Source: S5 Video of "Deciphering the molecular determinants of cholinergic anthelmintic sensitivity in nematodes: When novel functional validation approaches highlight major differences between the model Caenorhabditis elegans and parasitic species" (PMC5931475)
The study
The authors ask which acetylcholine receptor subunits matter for the action of the anthelmintic drugs levamisole and pyrantel in parasitic nematodes. They express subunits in Xenopus oocytes and in C. elegans, and use RNAi in larvae of Haemonchus contortus, a blood-feeding parasite of sheep.

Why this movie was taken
It belongs to a set filming second-stage (L2) H. contortus larvae after soaking in siRNA against single receptor subunit genes, alongside a control without siRNA. Here the larvae (Weybridge isolate) were exposed for 72 h to 1 µM siRNA targeting Hco-acr-8, which encodes the ACR-8 subunit. L2 larvae feed actively and were soaked in culture medium at 20°C. No drug is mentioned for this movie. It is a single greyscale view of many larvae in liquid, with no fluorescent marker and no printed labels. Frame interval, clock and scale bar are not given; the pale band along the top edge is not identified.

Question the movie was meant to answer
What do the posture and movement of the larvae look like after 72 h of exposure to siRNA against Hco-acr-8?

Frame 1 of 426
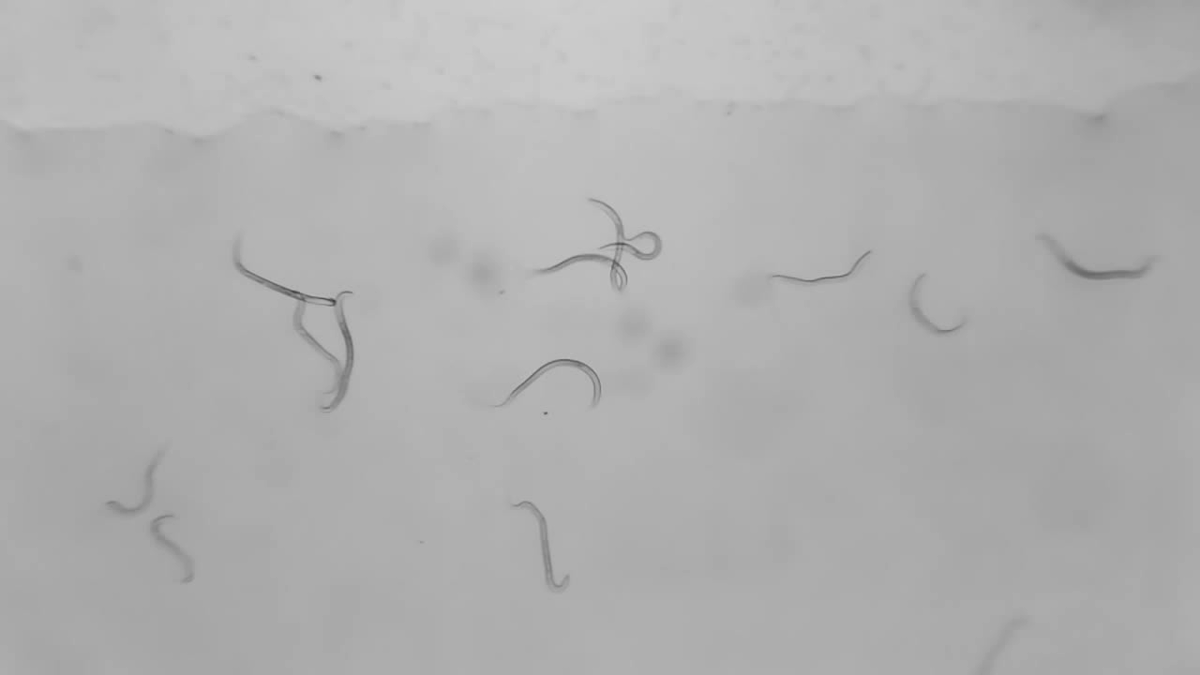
These Haemonchus contortus L2 larvae move with a simple neuromuscular system: motor neurons along the nerve cords release acetylcholine onto body-wall muscle, which bends a pressurised, cuticle-covered body. In nematodes generally, as worked out mainly in C. elegans and Ascaris, excitation on one side is paired with GABA inhibition on the other, so dorsal and ventral muscles alternate and a wave travels along the worm. The muscle responds through pentameric acetylcholine-gated channels. In Haemonchus, ACR-8 can join UNC-29, UNC-38 and UNC-63 in a levamisole-sensitive receptor. The siRNA is meant to destroy Hco-acr-8 mRNA, so the movie asks whether larvae can still bend and swim with less of this subunit; the knockdown itself is not visible here.

At this moment the larvae hold varied shapes: open arcs, shallow S-bends, a tight loop where two bodies cross, and several with a fairly straight midbody and hooked ends. Muscle is therefore neither uniformly slack nor uniformly contracted across the group. The straight midbodies could reflect weak bend propagation, but could equally be one phase of a normal stroke. The faint ends of some larvae may be moving or simply out of focus, so one frame cannot separate active swimming from a held posture.

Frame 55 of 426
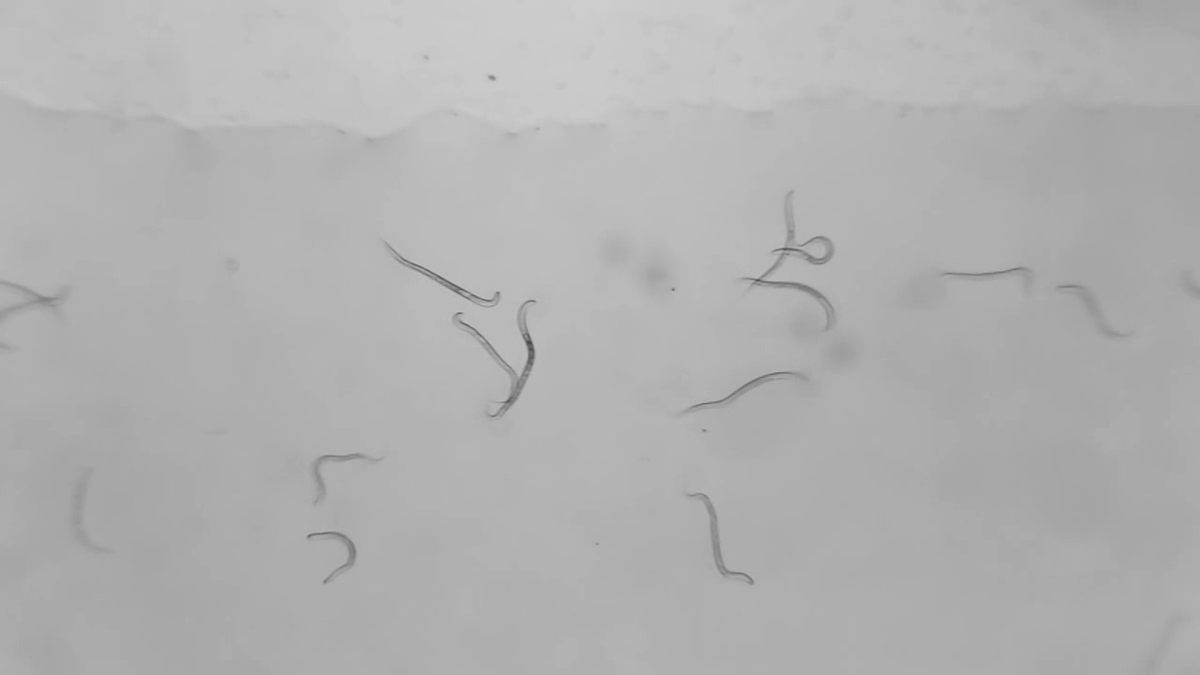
Body-wall muscle in several larvae is clearly driving repeated, full bending cycles. The free larva in the centre goes from an arch through an S-bend to a U curved the opposite way, then does the same again and ends in a shallow S, so it completes nearly two cycles at roughly 23 frames each. Its opposing muscle sides are therefore contracting in regular alternation, so acetylcholine excitation and, presumably, GABA inhibition still work there. The larva beating beside the looped one also reverses its curve.

Others bend much less. The larva below the centre and the one at the upper left keep straight midbodies while mainly their tips hook or unhook, so in these two the straightness is not just a passing stroke phase, as I had allowed. Bends may be failing to spread from the ends, or these larvae may simply be less active. The looped larva holds its coil throughout. Larvae and debris shift together, so that displacement is not swimming. Without the control, these differences cannot be assigned to ACR-8 loss.

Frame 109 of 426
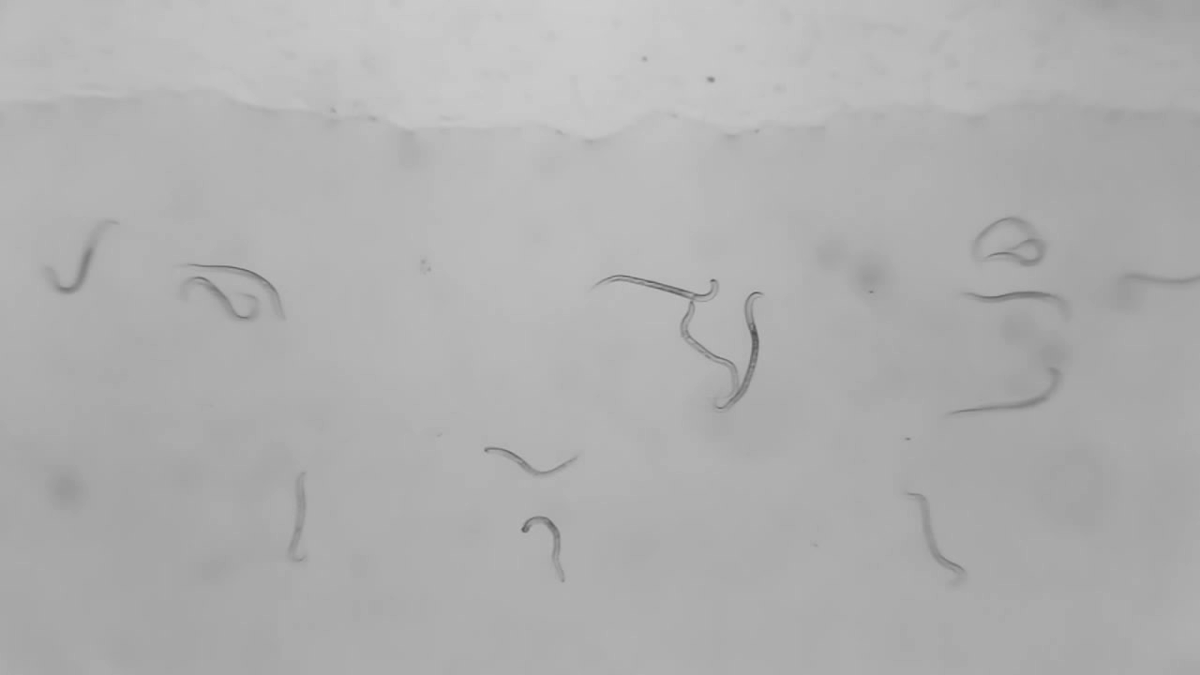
Neuromuscular drive is still strong in some larvae and weak in others side by side, and each larva mostly keeps its own level. The free larva alternates between U-shapes and arches twice more at the same rhythm, as does the upper larva of the lower pair, so both muscle sides still contract and relax in turn. A larva entering on the left closes into a ring and opens into a J, so tight coiling there is not a lasting contracture.

By contrast, the larva below the centre barely changes its straight midbody and oppositely bent ends. The upper one keeps its straight midbody and one hooked end, while its other tip slowly swings from one side to the other. Its two neighbours bend more, but slowly; contact may restrain them. The looped larva has still not opened after more than four strokes of the free larva, so sustained one-sided contraction is possible there; the body arching and straightening across it belongs to a separate larva.

The free larva has moved only about two-thirds of its length past nearby debris in four strokes, so it gains little ground. The mixture could reflect uneven ACR-8 knockdown, or normal variation in vigour.

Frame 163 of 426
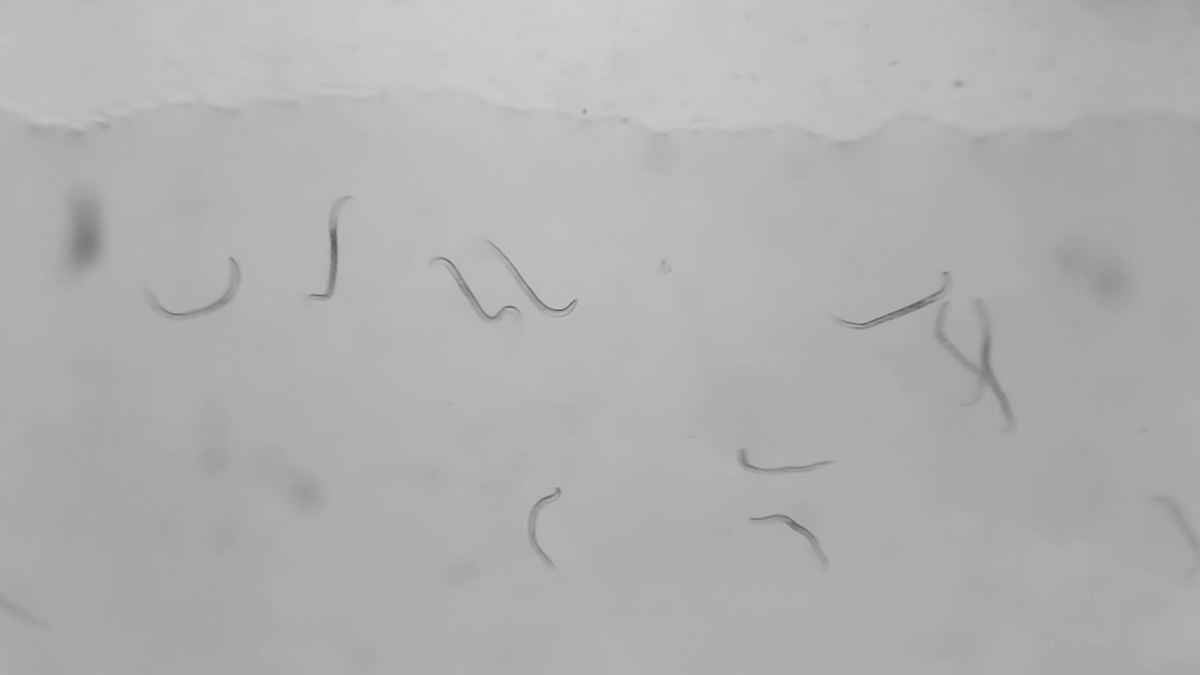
The neuromuscular split between larvae persists, though a straight midbody is not by itself a sign of weakness. The vigorous larva on the left passes from a J through an S to a near-closed ring, straightens, then hooks and opens again. It twice shows a nearly straight midbody with one sharply bent end, but only in passing, so its muscle both contracts locally and relaxes. The larva following it reverses through an S between U-shapes, and the upper one of the lower pair goes from U to arch and back.

The upper central larva pivots almost as a rod: its midbody stays straight while its far tip reverses. Probably muscle is driven mainly near the ends, or a neighbour is pushing it. That neighbour bows and reverses, crossing the other. In the left-hand touching pair, one larva arches and straightens while its partner keeps a V with a hooked end, even once they lie apart, so contact alone does not explain that posture. ACR-8 loss remains only one possible cause.

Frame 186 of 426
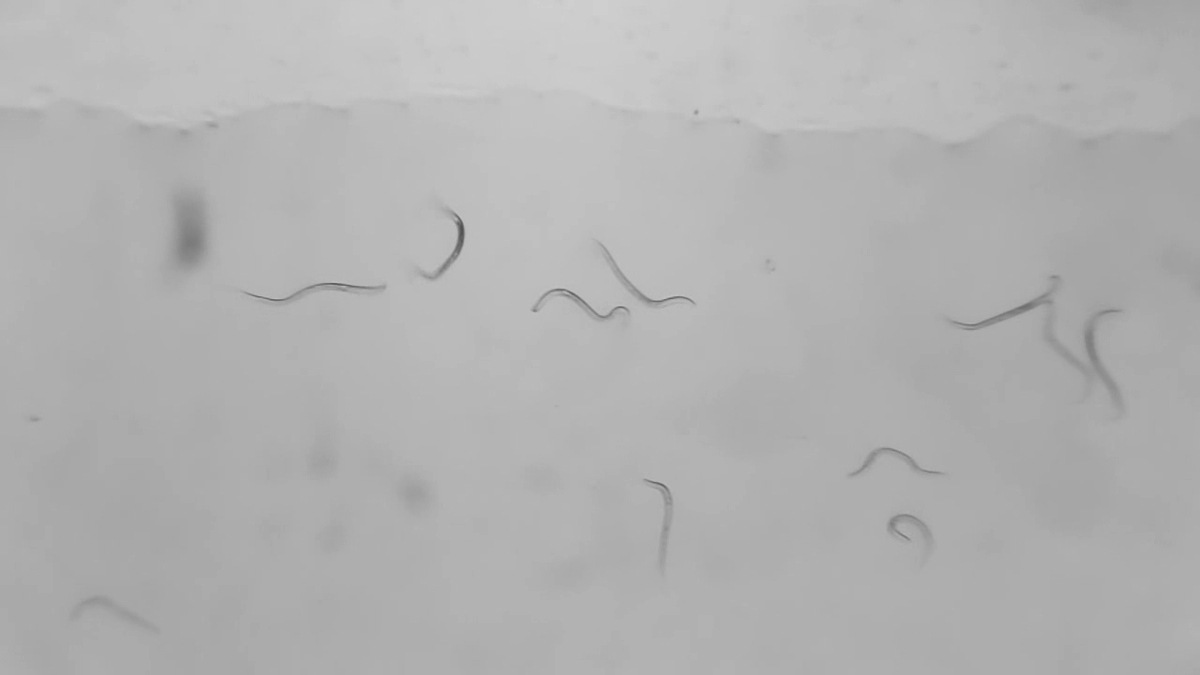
In the active larvae, motor drive now clearly travels along the body rather than simply switching sides. The leftmost larva in the upper row starts as a U. An opposite bend appears at one tip, enlarges toward the midbody and displaces the old curve, then flattens into a shallow S. Its neighbour reverses from one deep C to the other in the same way, and the upper larva of the lower pair passes a new bend inward from its hooked end. Motor neurons are therefore recruiting successive muscle regions. In C. elegans forward swimming, such waves start at the head, but I cannot identify heads here.

The larva beneath it curls one end into a hook, a local contraction that may or may not be held. In the central pair, the larva that had kept a V arches its free end into an extra bend, making a zigzag, while its partner, which arched earlier, now rests in a shallow V of its own. The rod-like larva on the right stays straight beside a reversing neighbour. Remaining ACR-8 could sustain the strong waves. So could receptors without it: in oocytes, Haemonchus UNC-29, UNC-38 and UNC-63 alone still form an acetylcholine receptor, though a less sensitive one (PMC10867575).

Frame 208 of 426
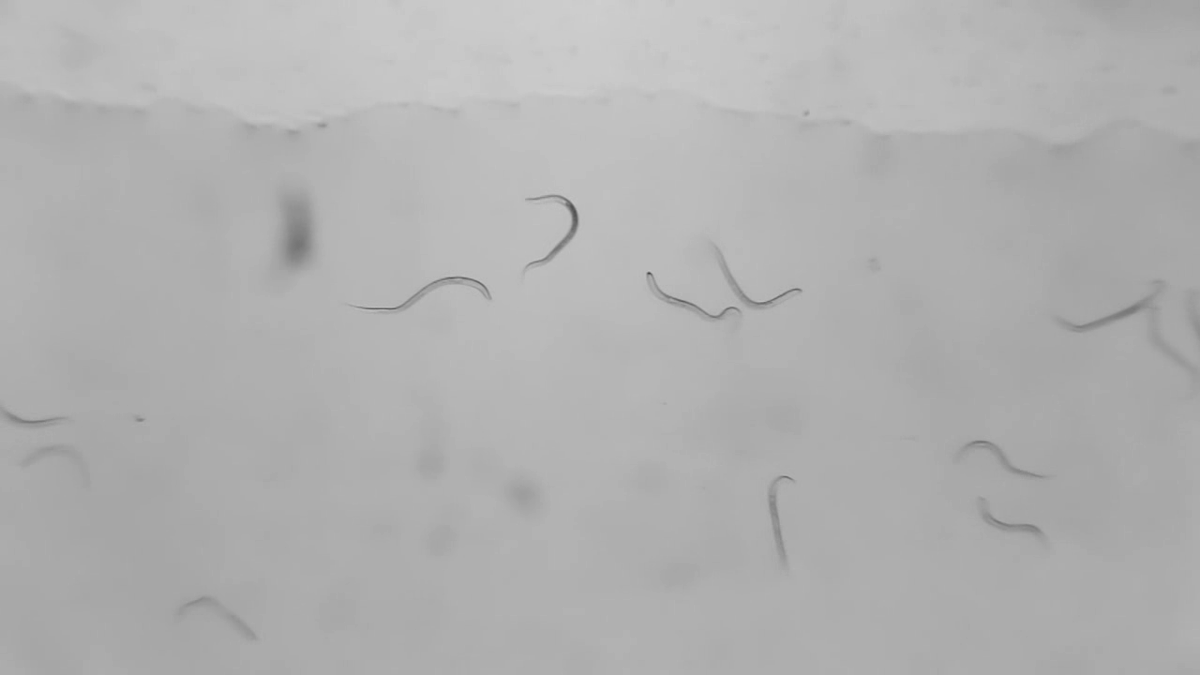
The vigorous larvae now show a complete swimming cycle, so their motor circuit is generating a rhythm as well as a travelling wave. The C-shaped larva in the upper row straightens, bends into the opposite C and returns, its upper end leading and its lower end lagging. Its neighbour repeatedly starts bends at its blunt end and passes them toward its finely tapered end. Those are probably head and tail, which would make this forward swimming and partly answers my earlier doubt about heads.

In the lower pair, the hooked larva uncurls into a shallow S, so that contraction was not held, and its partner completes a reversal.

Over the same interval, the lower central larva reverses only its end hook, with little midbody bending. The rod-like larva and the one at lower left barely change. Weak excitation beyond the ends, or simply low drive, could explain this; either could occur with or without ACR-8 loss.

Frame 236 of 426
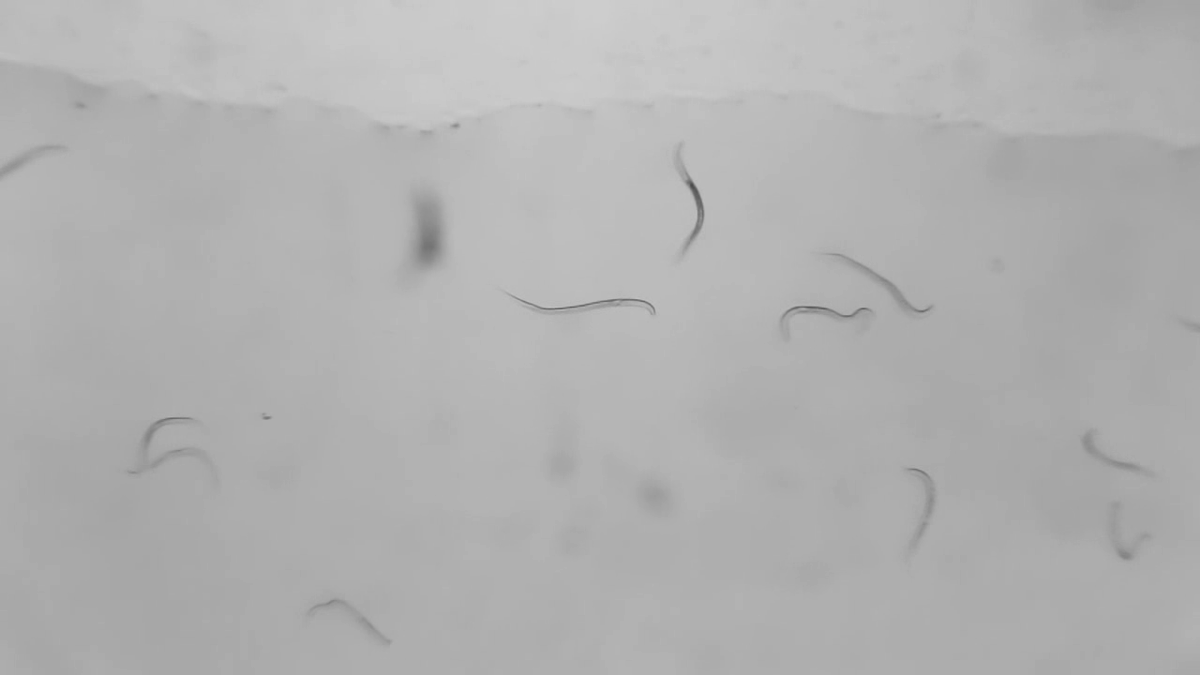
Low motor output in some larvae is not fixed: the lower central larva, which had mostly reversed only its end hook, now bends its whole midbody into a deep C, unfolds through a shallow S and curves the opposite way. Its midbody muscle can therefore be excited on both sides, so weak excitation beyond the ends no longer explains its earlier straightness; intermittent drive fits better.

Rhythm also differs between vigorous neighbours. The upper larva swings from one C to the other and back in a steady cycle, each new bend starting at its upper end. The larva beside it holds its arch, then flicks its blunt end over, spreads this into a U and soon hooks that end back, supporting the blunt end as the probable head.

In the central pair, one larva's V opens into a straighter body with a hooked tip, while its partner reverses one end slowly. The lower left larva stays bent. Uneven knockdown or ordinary pauses could both explain this variation.

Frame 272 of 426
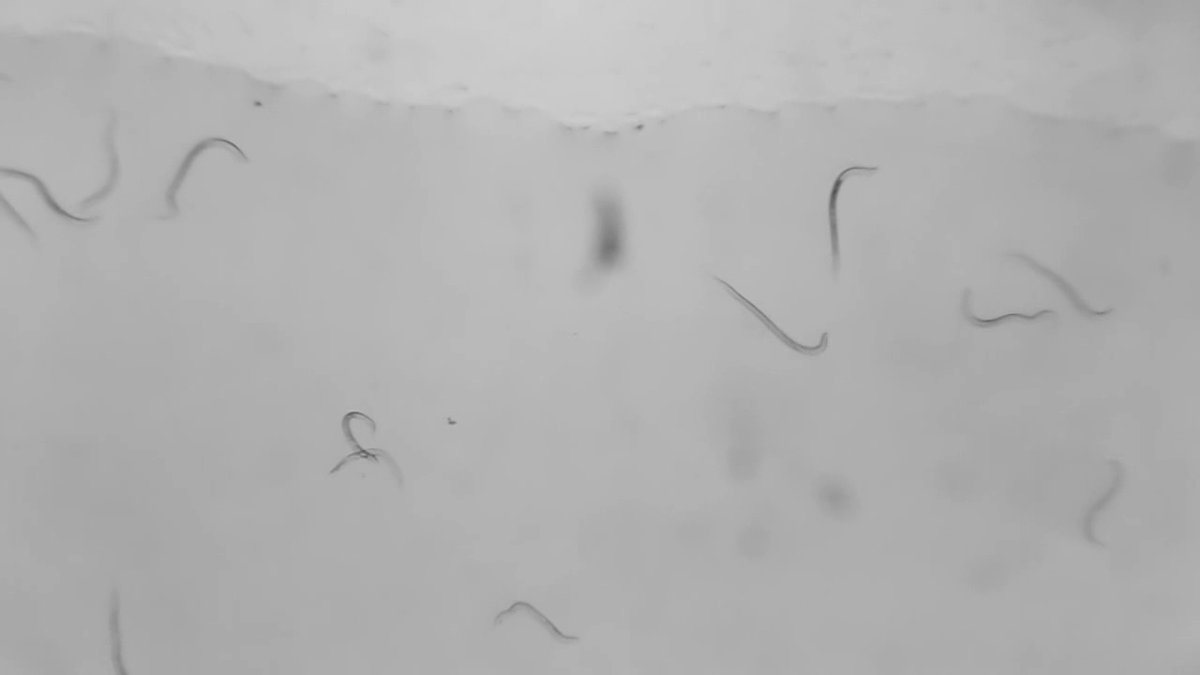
The blunt-ended larva shows one wave running most of its length. An arch forms behind the blunt end, deepens in the midbody, then shifts toward the tapered tail, while the blunt end has already flipped to start the opposite bend. Muscle is therefore excited in sequence, with the next half-cycle launched before the last finishes; this strengthens the head-first reading. Its upper neighbour completes a full cycle in that time, re-forming its end hook.

The lower central larva keeps its recovered drive, unfolding from one deep C into the opposite C and then an S. In the overlapping pair on the left, one larva curls from a shallow S into a tight hook while its partner holds its arch. In the central pair, the wavy larva reverses one end, and its straighter partner, the former V, bows near its end, then straightens.

The lower left larva hardly changes its bend, perhaps reflecting steady uneven muscle tone or inactivity. ACR-8 loss evidently does not abolish propagation in every exposed larva, if knockdown occurred in them.

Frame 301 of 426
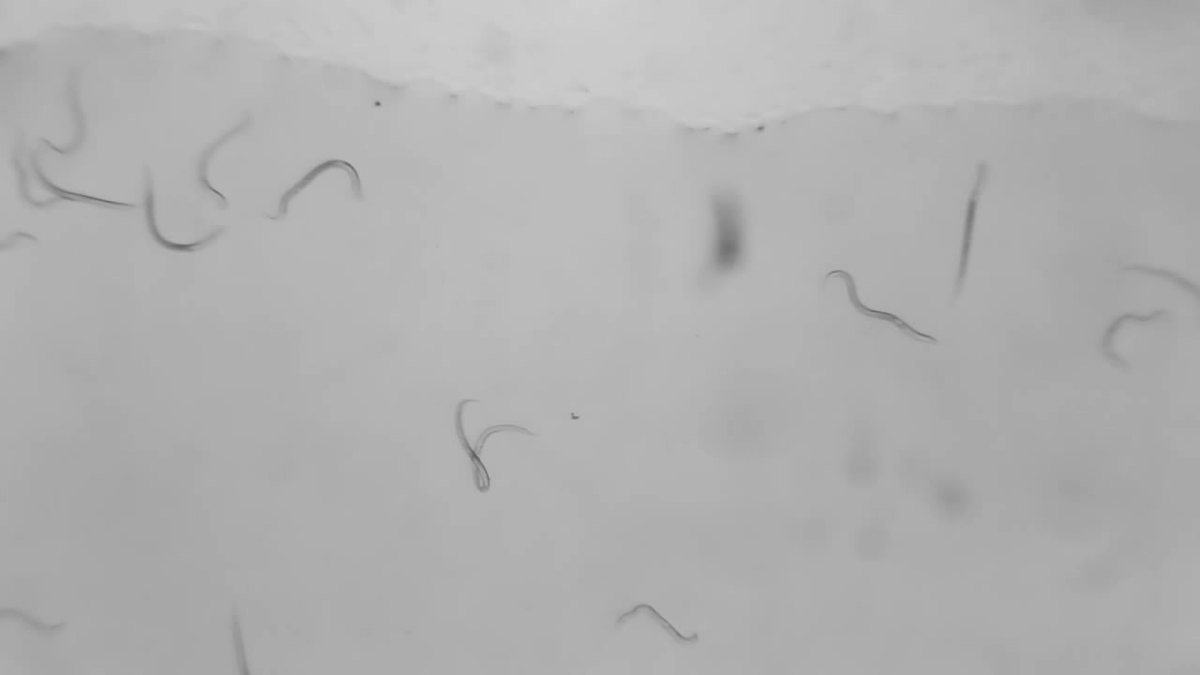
The blunt-ended larva, which had been passing waves from its blunt end, now seems to switch the direction of its motor drive. Its hooked blunt end relaxes until the body is almost straight, then a bend starts near the tapered end, deepens into a hook and folds the body into a compact S. In C. elegans, tail-first waves drive backward swimming through a separate set of cholinergic motor neurons; a brief reversal is probable here, but my head-tail assignment could be wrong.

Its upper neighbour only loosens and re-forms a hook on the same side before straightening, so its earlier full alternation has weakened, at least for now. On the left, one larva swings from a downward hook into a U, while its neighbour relaxes its arch and rebuilds it.

In the overlapping pair, the tight hook opens as a narrow loop forms at the opposite end, so this coiling is again reversible. The lower larva still holds its bend. Drive clearly fluctuates within individuals, which a fixed knockdown level alone would not explain.

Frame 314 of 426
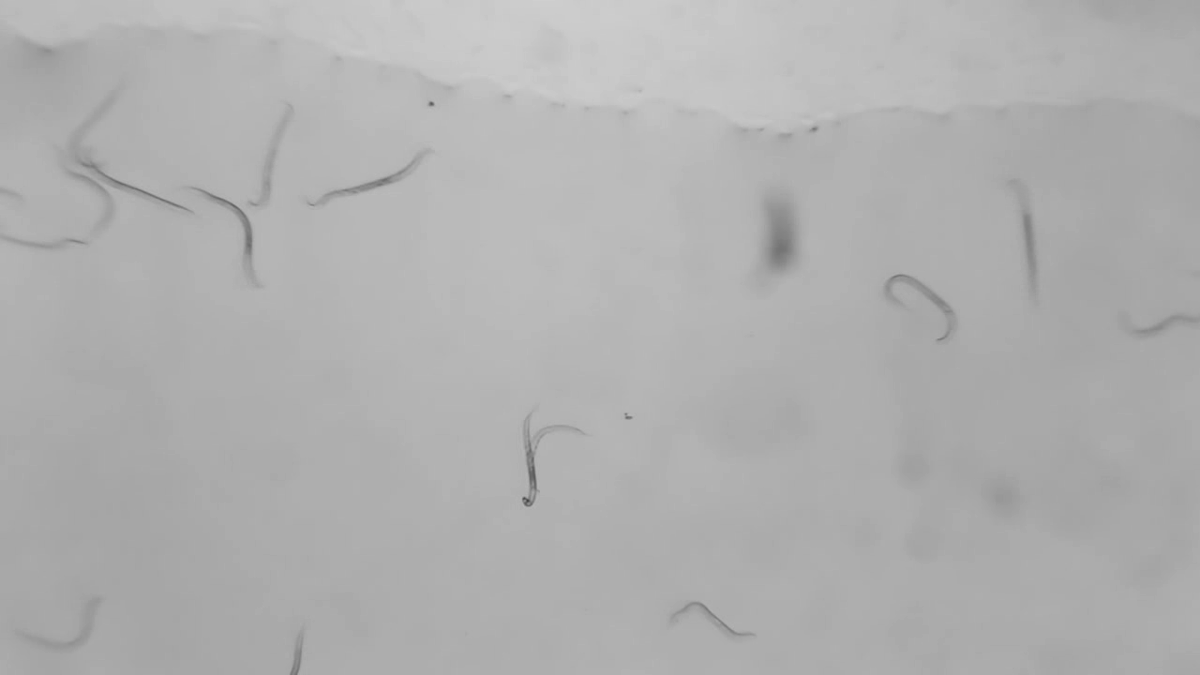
The upper-right larva restarts its rhythm after pausing nearly straight, so its motor circuit had paused, not failed. A bend begins at its upper end, deepens through the midbody, then shifts toward the lower end as the body straightens and tilts the other way. One half-stroke is shown; the opposite bend has not yet formed.

The larva beside it keeps its hooked end while the counter-bend in its midbody fades and its other end curls to the same side, turning the S into a C. This could be the tail-first wave arriving or a new head bend starting, so my reversal reading remains tentative.

On the left, one larva goes from U through nearly straight to an arch, a full switch of contracting side, and its neighbour flattens its arch and lifts one end. The central loop tightens into a knot-like tip, by contraction or by rolling edge-on, while the adjoining curved body and the lower larva's main bend barely change.

